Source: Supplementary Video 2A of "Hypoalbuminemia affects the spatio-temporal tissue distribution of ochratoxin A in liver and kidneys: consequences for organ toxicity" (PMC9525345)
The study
The authors use two-photon intravital imaging in anaesthetised wild-type, heterozygous and homozygous albumin knockout mice to ask how serum albumin, which binds OTA strongly, affects the toxin's distribution in tissue and its organ toxicity.

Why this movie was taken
It is the kidney recording for one genotype, most likely wild-type (the caption covers three files, A to C, and this is the first). Blue is OTA, seen by its own fluorescence; tissue auto-fluorescence may also contribute. Red is TMRE, a mitochondrial membrane potential marker injected about 10 min before recording to show tissue morphology; TMRE-positive cells are tubular epithelial cells. The compartments measured are inter-tubular capillaries, tubular lumen and tubular epithelial cells. A 5 mg/kg OTA bolus was given by tail vein catheter within about 20 s after recording began; the first few frames are pre-injection. Single panel; printed clock 0.00 to 30.20 min; scale bar 50 µm.

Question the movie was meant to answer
In which kidney compartments does the OTA signal appear, and how does it change over time in each?

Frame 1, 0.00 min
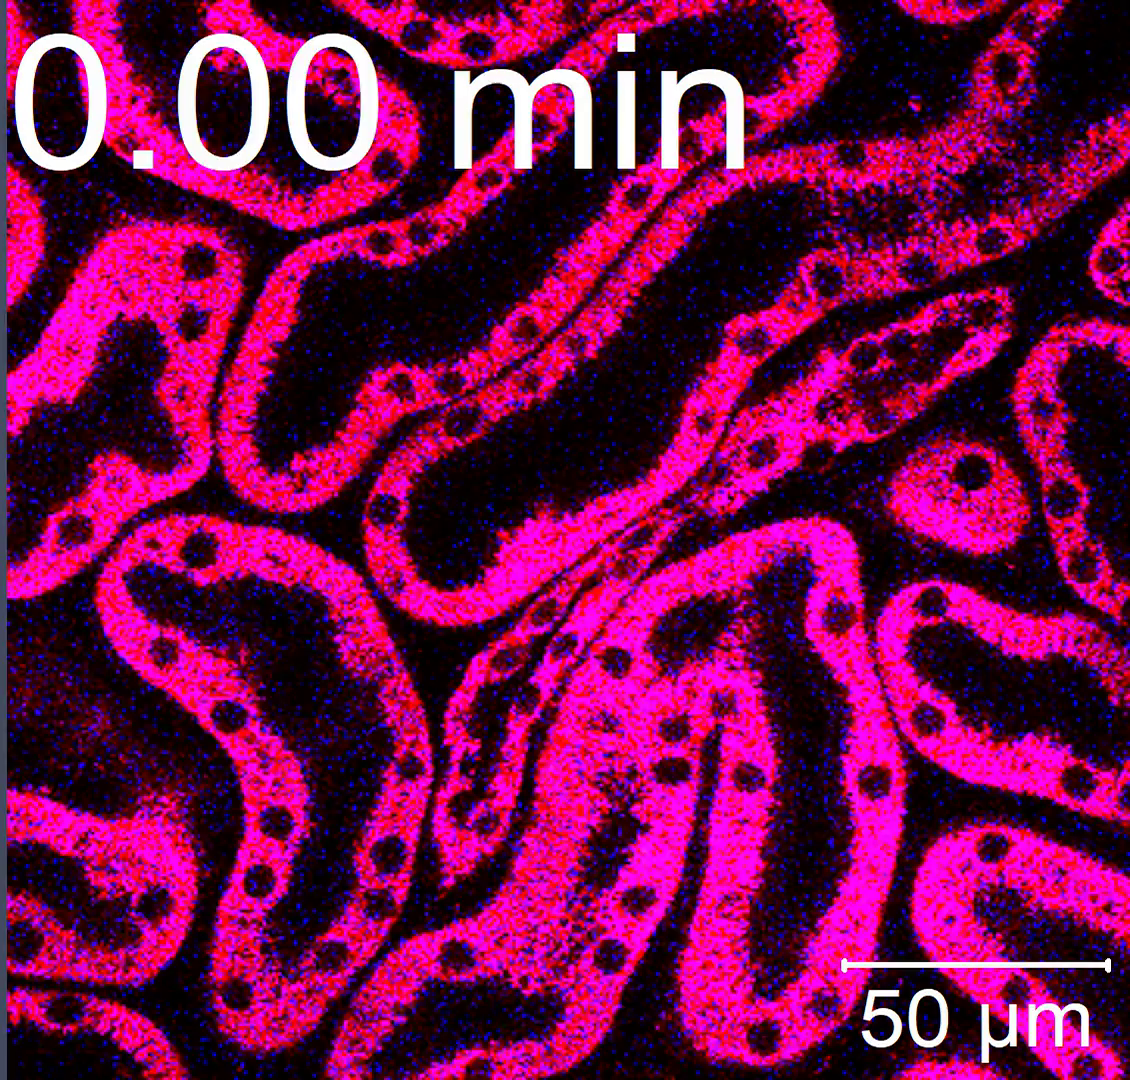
The kidney cortex here is at its pre-toxin baseline: tubular epithelial cells are energised, and neither the capillaries nor the lumens carry a clear OTA-channel signal. TMRE fills the epithelial cytoplasm, reporting polarised mitochondria, and spares the round nuclei. These mitochondria supply ATP for the basolateral Na/K-ATPase, which drives reabsorption. Most of the wide tubules are probably proximal, while the slender, patchily stained ones between them may be distal or connecting segments. Their lumens are open, consistent with continuing filtration, though flow itself cannot be seen. The dark gaps between tubules hold the inter-tubular capillaries, whose blood is still unlabelled.

The epithelium already gives signal in the OTA channel, overlapping TMRE. Since this precedes injection, it is most likely auto-fluorescence, with NAD(P)H a plausible source, so later OTA uptake must be judged against it.

The bolus will test which route OTA takes. From other work, plasma OTA is almost entirely albumin-bound, which limits glomerular filtration, while basolateral organic anion transporters can take up the free toxin and apical carriers can move it into or out of the lumen. If this is a wild-type mouse, albumin should hold much OTA in the capillaries; the order and persistence of signal across compartments will test that.

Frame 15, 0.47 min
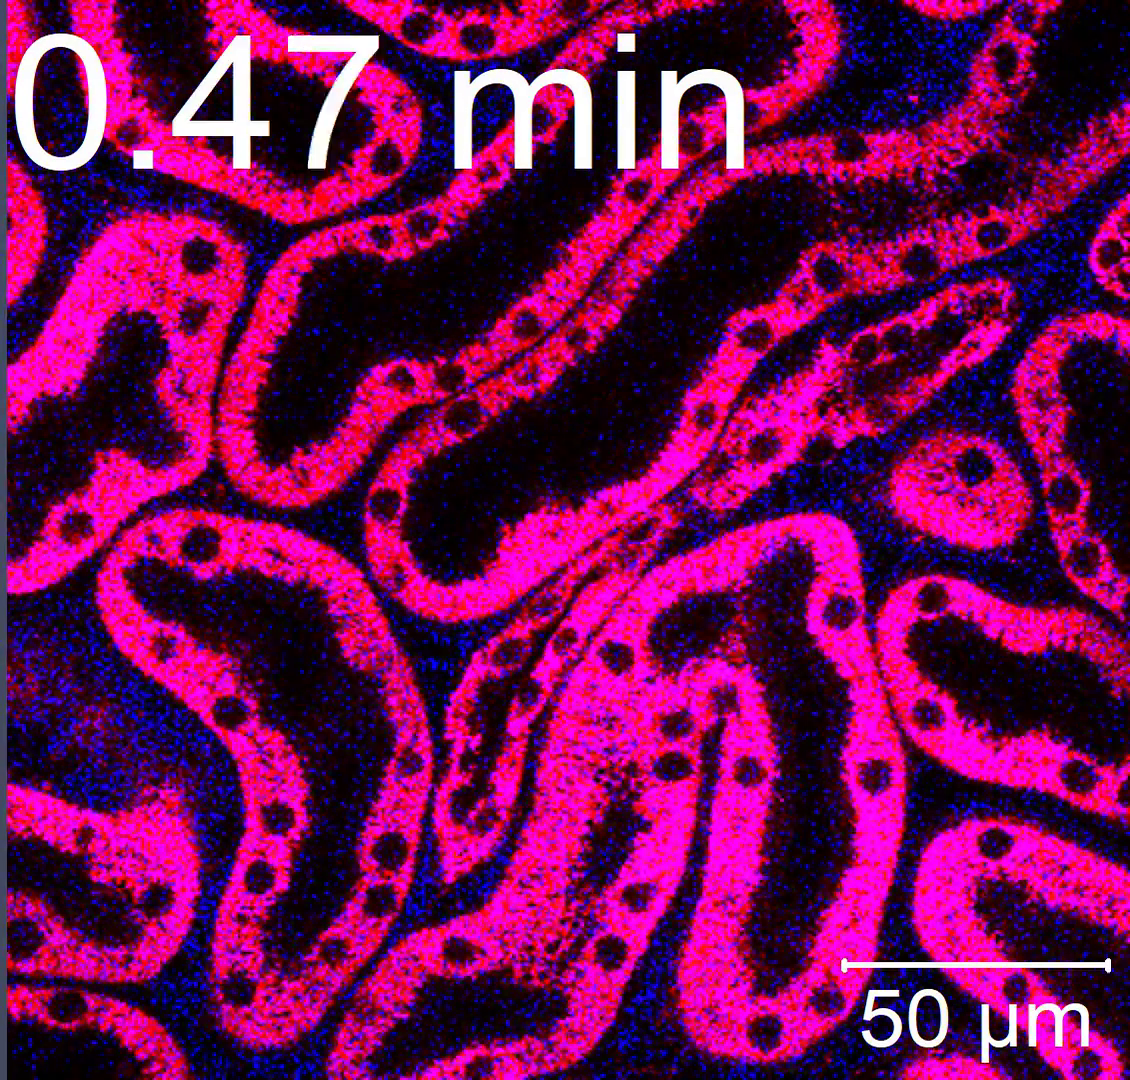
The OTA bolus has reached the kidney through the blood, and a little of it is filtered straight away. The inter-tubular capillaries are dark at 0.17 min, begin to light up at 0.20 min and carry OTA throughout the field by 0.23 min, so they are open and well perfused. Their signal is strongest at 0.23–0.30 min and has fallen by about a quarter by 0.47 min, probably as the concentrated first pass mixes into the whole blood volume.

A faint OTA pulse crosses the tubular lumens just behind it. The two wide tubules with the weakest auto-fluorescence fill first: their lumens rise at 0.23 min, peak at 0.27 min at roughly a quarter of the capillary gain, and are back to baseline by about 0.33 min, while the neighbouring capillaries stay labelled. Smaller rises in two other lumens follow at 0.30 min and, in one of them, again near 0.45 min, though these are closer to noise. That order fits filtrate passing from early proximal segments to later ones. Probably the dense slug briefly carried more free toxin than albumin had yet bound. Albumin also brightens OTA (PMC6162703), so free toxin in the filtrate may be underestimated.

The epithelium's OTA-channel signal rises by only about 5%, most near its basal side, so slight uptake and glow from adjacent capillaries are both possible. TMRE is unchanged, giving no sign of mitochondrial depolarisation.

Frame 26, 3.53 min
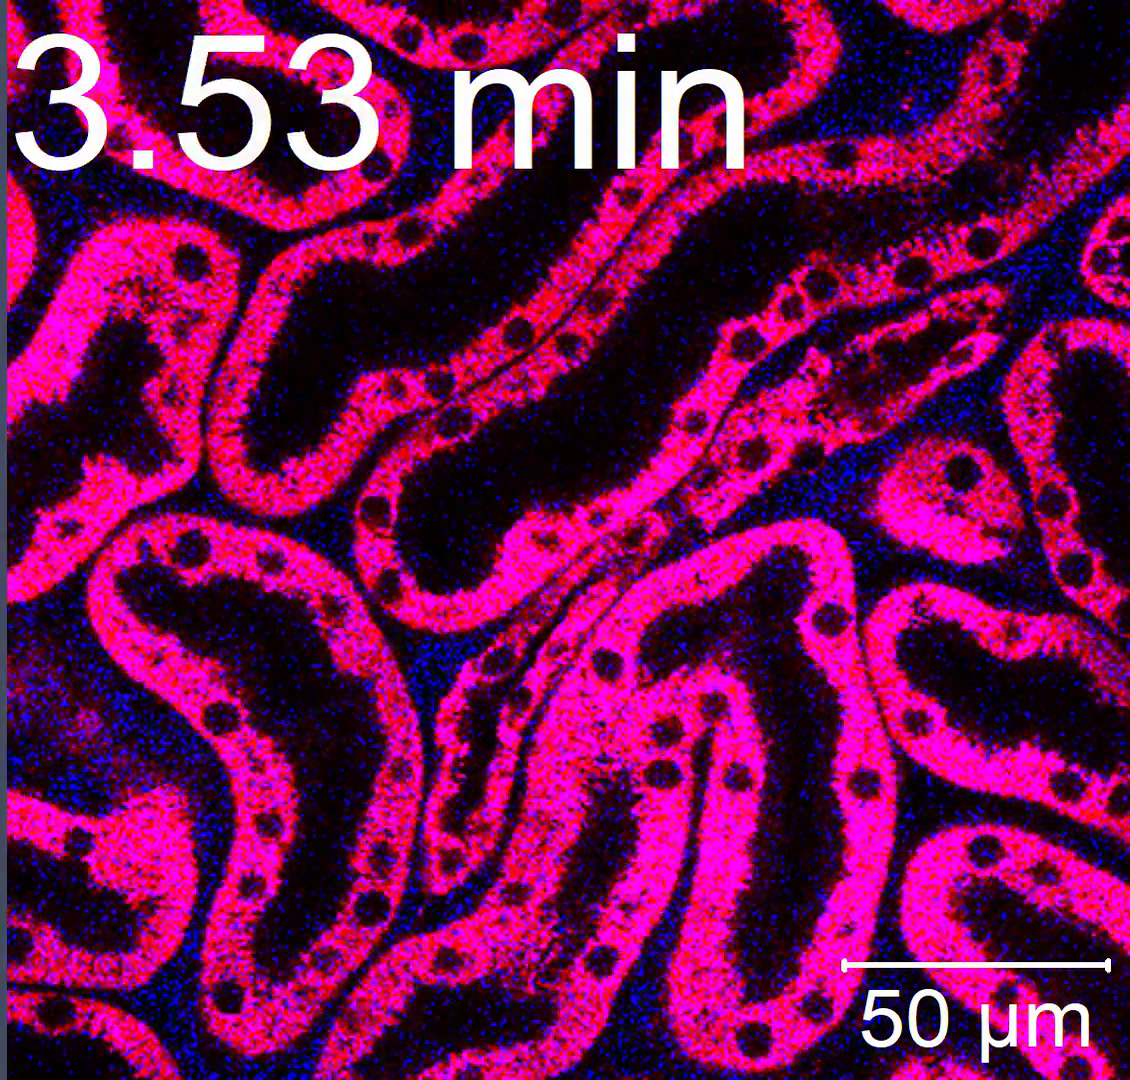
The kidney's blood is now holding OTA rather than quickly clearing it. The inter-tubular capillaries still carry signal three minutes on, at the 0.47 min level, so the early pulse has become a sustained plasma pool. This is what a large albumin-bound reservoir would produce, although bound and free toxin cannot be told apart here.

Filtration of visible OTA has not continued at its first-pass level. The two lumens that filled briefly at 0.27 min stay at baseline, and a faint excess in one or two later lumens, close to noise, is gone by 3.53 min. If toxin in the plasma pool were freely filtered, these lumens should keep receiving it, so the contrast with the still-labelled capillaries suggests that most of the pool is now held by albumin. Low-level entry remains possible, because filtered OTA may be reabsorbed and free toxin fluoresces less than albumin-bound OTA.

The epithelium's small early gain in the OTA channel has mostly faded, with no build-up, so basolateral uptake is slow or still masked. The fade is hard to interpret because visible nuclei and tubule outlines show that the optical section shifts from about 1.9 min. TMRE remains high, with no sign of mitochondrial depolarisation.

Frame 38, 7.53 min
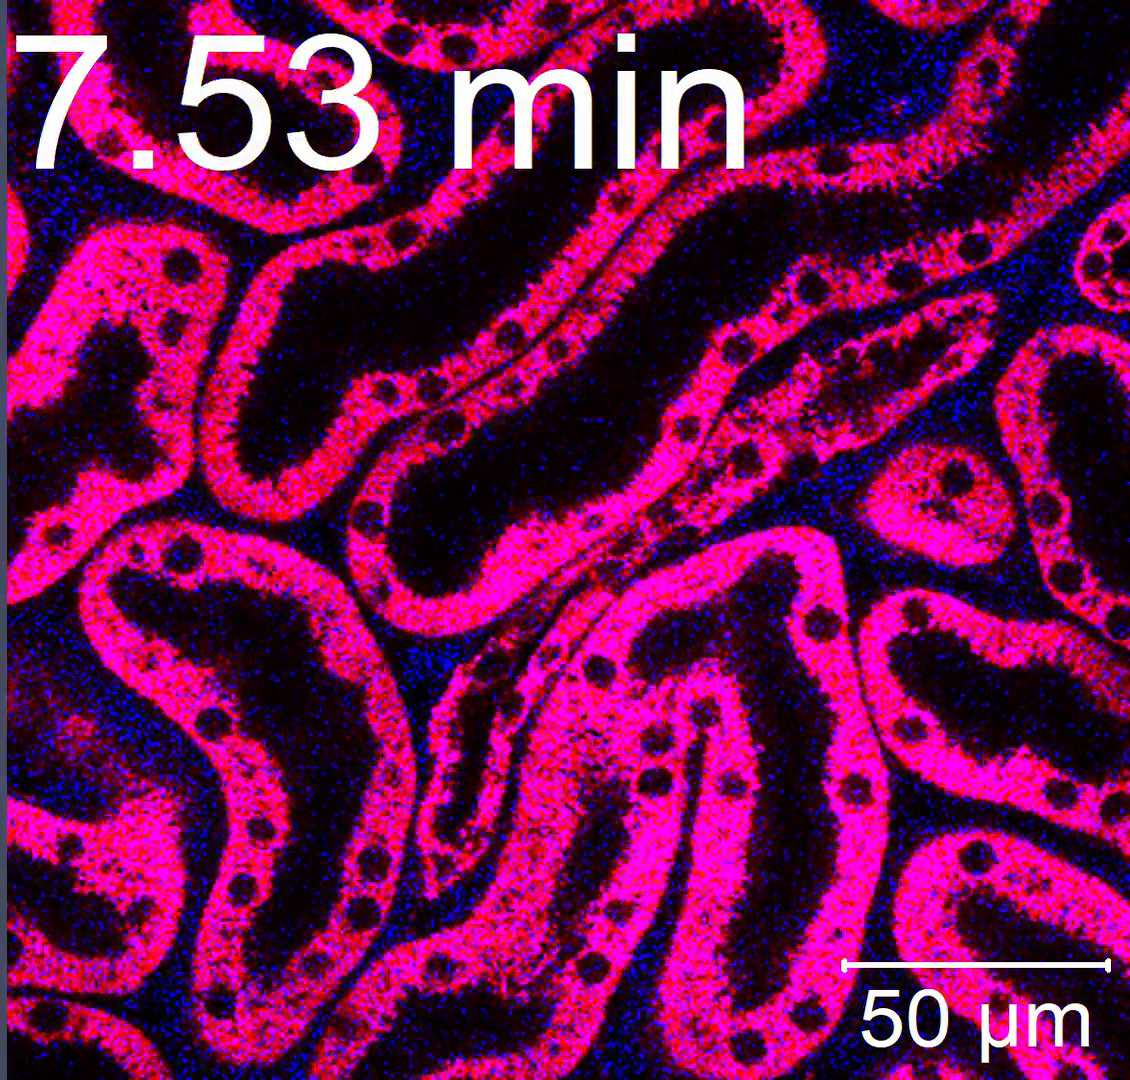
The kidney has settled into a slow phase in which plasma still holds most of the visible new OTA. Capillary signal is level from 0.5 to 7.53 min, with no fall beyond noise since 3.53 min. A steady plasma pool after the first-pass drop fits albumin releasing only a little free toxin at a time.

OTA has not visibly spread through the interstitium either: the narrow clefts where neighbouring tubules abut stay dark beside the labelled capillaries. That fits toxin retained with albumin, which crosses capillary walls slowly, although such thin spaces could hide a weak signal.

The lumens show only scattered noise, so after the brief early pulse neither filtration nor secretion has built up detectable OTA there. The epithelium's OTA-channel signal is back at its pre-injection level, leaving slow basolateral uptake possible but unproven. TMRE stays high, so there is no sign of acute mitochondrial depolarisation.

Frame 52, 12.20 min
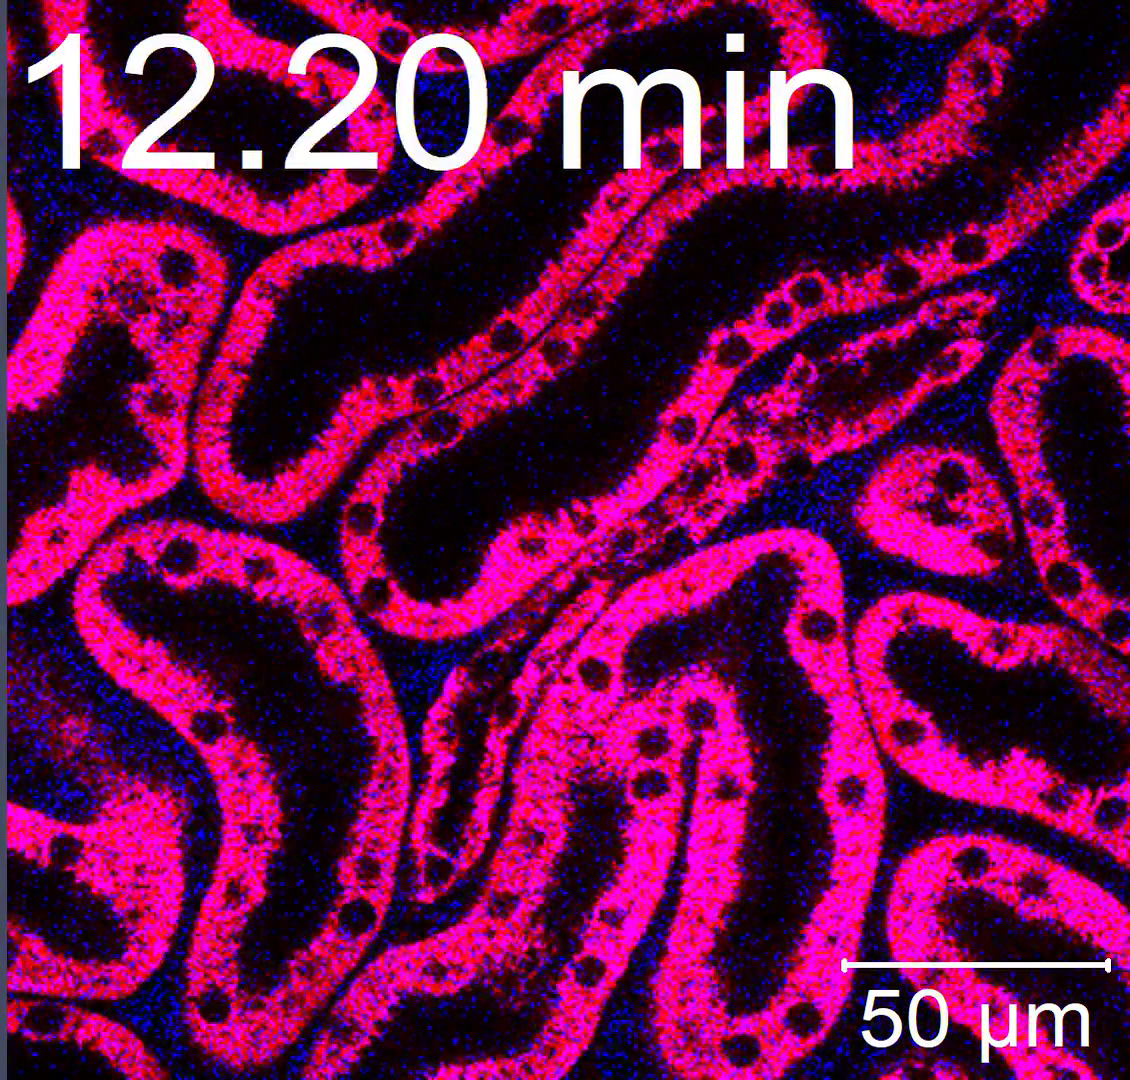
The kidney remains in its slow phase, with OTA held mainly in the blood, but the plasma pool now begins to fall a little. By 12.20 min the added signal in the inter-tubular capillaries is roughly a tenth below its level at 7.53 min. Distribution into other organs such as the liver is a likely cause. The optical section also shifts near 9 min, however, and epithelial OTA-channel signal dips by a few percent with it, so part of the fall may be optical. From other work, albumin binding gives OTA a plasma half-life of days or longer, depending on species (PMC4848637), so a rapid loss is not expected.

The apical side of the epithelium is also informative. The brush border holds no mitochondria, so it lies within the TMRE-negative zone lining the lumen. No OTA band builds up there or just beneath it, giving no sign of substantial reabsorption of filtered toxin, though a weak signal could be missed.

Epithelial OTA-channel signal does not exceed its auto-fluorescence. A mottled, TMRE-poor area just above one lumen, faint since the start, is larger from about 9.20 min, and the slender tubules look patchier. Nuclei come and go at the same moment, so a moved optical section is likelier than local depolarisation.

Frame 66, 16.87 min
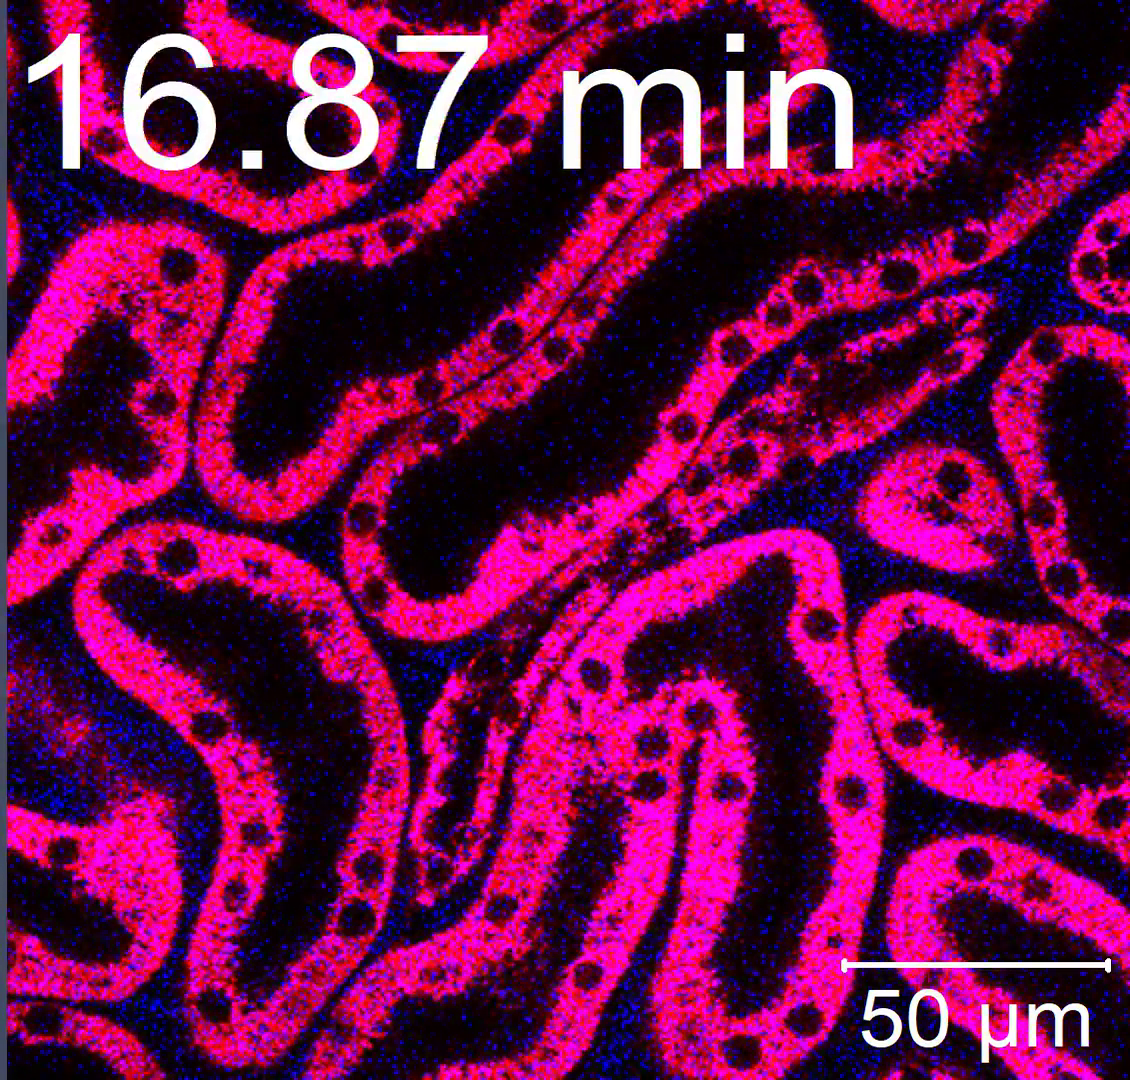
The kidney shows no new phase by 16.87 min: plasma still carries most of the visible added OTA. Capillary signal has drifted slightly lower again and is now roughly a sixth below its level at 7.53 min, so some OTA is probably leaving the plasma for other tissues or excretion, though slowly. The shifting optical section may add to this fall. The lumens still show no sustained rise.

The epithelial nuclei offer a useful check on uptake. They hold no mitochondria and little auto-fluorescence, and OTA is small enough to pass nuclear pores, so freely diffusing cytosolic toxin should appear there. They stay dark, suggesting that such toxin remains below detection. OTA bound to cytoplasmic proteins or held in organelles could still be masked, so this does not exclude uptake.

The TMRE-poor patch near one lumen persists, varying in size without steadily spreading, while several nuclei elsewhere come into sharper view. That still favours a small shift in the optical section over local mitochondrial failure. TMRE otherwise stays high, with no sign of widespread acute depolarisation.

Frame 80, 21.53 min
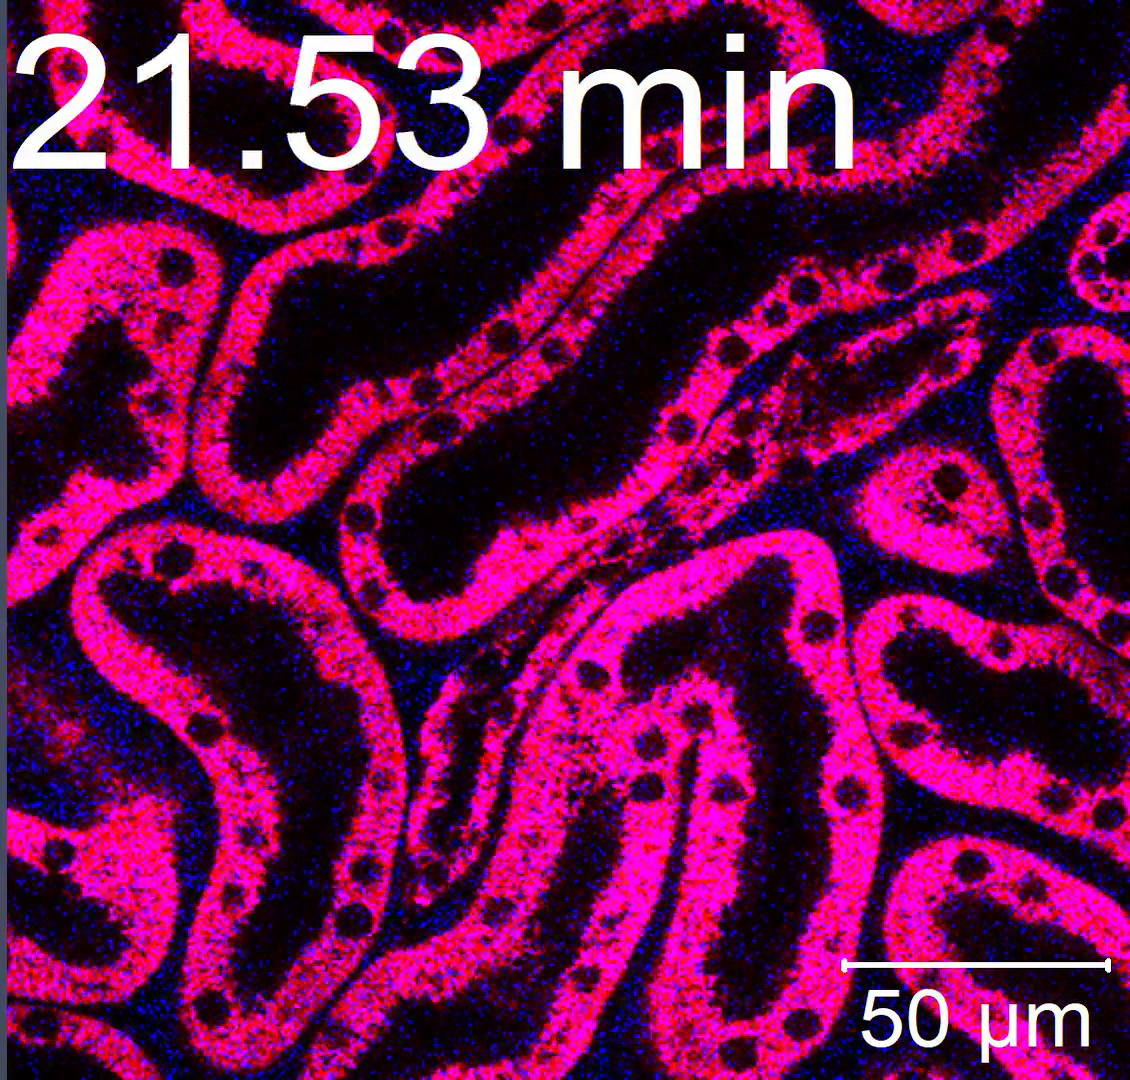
The kidney is still in its slow phase, with no new compartment taking up visible OTA. The inter-tubular capillaries remain labelled at 21.53 min, with only a slight further fall since 16.87 min that is within noise. Added signal is now about a fifth below its level at 7.53 min, and most of that loss came between about 8 and 17 min. Slow distribution into other organs and elimination could explain it. Flowing blood is constantly renewed, so local photobleaching is an unlikely cause, but the moving optical section could contribute.

Any OTA leaving the plasma does not visibly collect here: lumens and epithelial nuclei stay dark, and the epithelium's OTA-channel signal shows no rise above auto-fluorescence.

The TMRE-poor patch near one lumen varies and has partly filled in by 21.53 min, while a nearby nucleus blurs out of view. This strengthens the case for a moving optical section rather than progressive mitochondrial failure. TMRE stays high in the wide tubules, so they show no sign of acute depolarisation.

